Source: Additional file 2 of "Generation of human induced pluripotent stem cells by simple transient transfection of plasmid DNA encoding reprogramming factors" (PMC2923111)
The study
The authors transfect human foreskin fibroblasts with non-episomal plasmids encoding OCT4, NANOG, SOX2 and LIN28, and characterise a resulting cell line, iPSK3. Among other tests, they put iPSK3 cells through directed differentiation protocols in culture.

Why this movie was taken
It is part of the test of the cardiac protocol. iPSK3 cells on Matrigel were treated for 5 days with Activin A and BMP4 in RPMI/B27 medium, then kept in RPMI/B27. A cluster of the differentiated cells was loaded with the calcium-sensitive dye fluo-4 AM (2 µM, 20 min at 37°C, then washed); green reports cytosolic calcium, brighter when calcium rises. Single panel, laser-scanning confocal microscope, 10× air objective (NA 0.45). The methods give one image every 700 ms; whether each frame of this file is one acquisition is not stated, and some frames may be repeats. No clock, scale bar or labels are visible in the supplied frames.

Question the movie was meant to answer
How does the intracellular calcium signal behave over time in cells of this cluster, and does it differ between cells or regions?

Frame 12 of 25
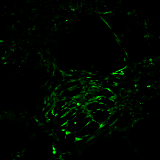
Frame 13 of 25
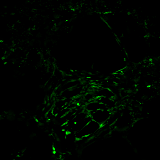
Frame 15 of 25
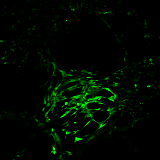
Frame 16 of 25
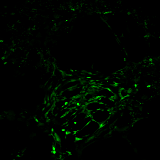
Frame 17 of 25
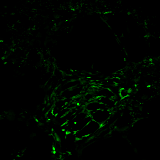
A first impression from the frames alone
Lower core lights one step early on the fourth beat only. Seen: at frame 14 the mid-core patch and branched junction brighten while the upper bundles stay low; all fire at frame 15. Other beats show no such lead, and frame 18 is quiet. The compact lower-margin cell, lower in the field and recruited on every beat, does not clearly rise at frame 14, which argues against a simple cut partway through a top-to-bottom scan. The core also looks somewhat dimmer one step after this beat (frame 16) than after others, as expected if it started earlier. Inference: either an initiation site was caught once, or this beat came early, for instance from a shifted pacemaker.

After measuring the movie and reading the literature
One slightly early heartbeat caught mid-scan
In one beating cluster of stem-cell-derived heart cells, one of six calcium beats probably came slightly early and was caught partway down a scanned image, so the lower centre seems to lead; a few pieces at the left and lower margin did light later than their neighbours, but a changed starting point is not shown.

First, what could not be tested. The scan direction, line time and pixel size are unknown, and the other five beats start between sampled rows. Nobody can tell from this file whether this beat started in a different place.

What is seen: the cluster beats six times, every four frames. Before one of the six beats, at frame 14, part of the core is already rising: about 15% in the mid-core, 55% in a small spot and about 60% in the junction and lower-right arc. The control areas move by 2% or less before the other five.

The rise is confined to the lower part of the picture. None of 70 small blocks above row 98 rises, but 41 of 71 below row 100 do. The border is clear in five of seven column strips and weak in the two right-most. The simplest reading is a beat that began while the laser was partway down the frame; this is inference.

The scan does not explain everything. Of 12 separate pieces at or below row 100, five rise and seven do not. Three of the silent ones are small pieces close to the edge or far right. The other four, all three left pieces and the compact cell, are silent in rows where neighbours have risen by 19-69%, and no straight edge at any tilt separates risen from silent tissue fully. Those four pieces rose later on this beat. Whether they are weakly coupled, slower or far from the start is untested.

Frames 15 and 16 are dimmer than after other beats in upper and mid-core alike. By decay, the cluster ran about 70-120 ms early, 2-4% of its cycle; peak-based estimates are smaller (14-86 ms), and the arc shows no shift. The mid-core is not more shifted than the rest, which argues against a new lead there. A recording slip is less likely: the slender independent cell decays normally across frames 13-14, though that is one comparison.

A 2-4% shift is ordinary: 19 hiPSC-derived clusters had a mean interval variation of 3%. The source paper speaks of rhythmic oscillation, yet Figure 5C plots the early foot in its 'cell 1' trace. That trace matches the mid-core patch, and all four traces seem not to match their outlines. What remains new is one ordinary beat caught mid-scan, with four late pieces; high-speed mapping over many beats would settle the order.

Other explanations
1. Shifted lead site on this beat only (about 10%). For: spot (0.55) and arc (0.62) are ahead of the rest. Against: the mid-core shift (about 67 ms) is not larger than upper or left (about 120 ms). The order in the five other beats is hidden, so it is neither shown nor excluded.

2. Pure scan cut, no real spatial pattern (about 10%). Against: left and compact pieces silent in the same rows, 4 of 4; no tilted line fits fully. Slower upstroke in those cells could mimic a delay.

3. Pure spatial pattern without scan cut (about 10%). For: edge weak in 2 of 7 strips. Against: 0 of 70 blocks risen above row 98.

4. Late recording of frames 14-17, then catch-up (about 8%). Tested: in the slender independent cell, the excess falls to 0.49 from frame 13 to 14, against 0.48 at the matching step of its other decay (frame 2 to 3); a 120 ms slip should give about 0.43 (inference). The C-shaped cell also tracks its earlier decay (19.1 vs 18.9) but is near baseline. One comparison each, so weak evidence against.

5. Noise, duplicates, saturation: rejected.

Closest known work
Nearest: PMC6773847 (opened in passages). 19 hiPSC-derived beating clusters had a mean beat-interval coefficient of variation of 0.030. Same: small beat-to-beat timing variation; a 2-4% shift is ordinary against it. Differs: electrode recordings at about 1.3 Hz, no imaging. Left as new: only that one such beat was caught during a scan, with four pieces lagging.

PMC2923111 (source; passages plus Fig. 5): plots the early foot, does not discuss it.

PMC9135279 (passages): per-beat pacemaker origin and translocations over 500 um in cardiomyocyte cultures. Same: origin can move. Differs: has the sampling to show it.

PMC5339708 (passages): hESC-derived monolayers, source stable over 20 min, changed over days; about 35-120 mm/s. Differs: electrical, speed not comparable here.

PMC7511828 (passages): hiPSC-derived sheets, unidirectional electrical spread but contraction from multiple sites. Differs: no calcium dye.

Searches 14-16, 19, 22, 23: titles and openings only; nothing closer seen.

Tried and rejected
Duplicates (none); saturation in the mid-core mask (6-8 px at every peak); noise (control areas at most 0.02; single small pieces up to 0.07). Row-only cut and tilted straight cut: incomplete fits. Core-specific lead in the later decay: not found. Frame slip: weak evidence against. Regional order in the brightfield movie: tiles dominated by the final jump, unusable. Corrected on review: the edge is clear in 5 of 7 strips, not 7 of 7; the lag is claimed for four pieces, not for the whole left against the whole right.

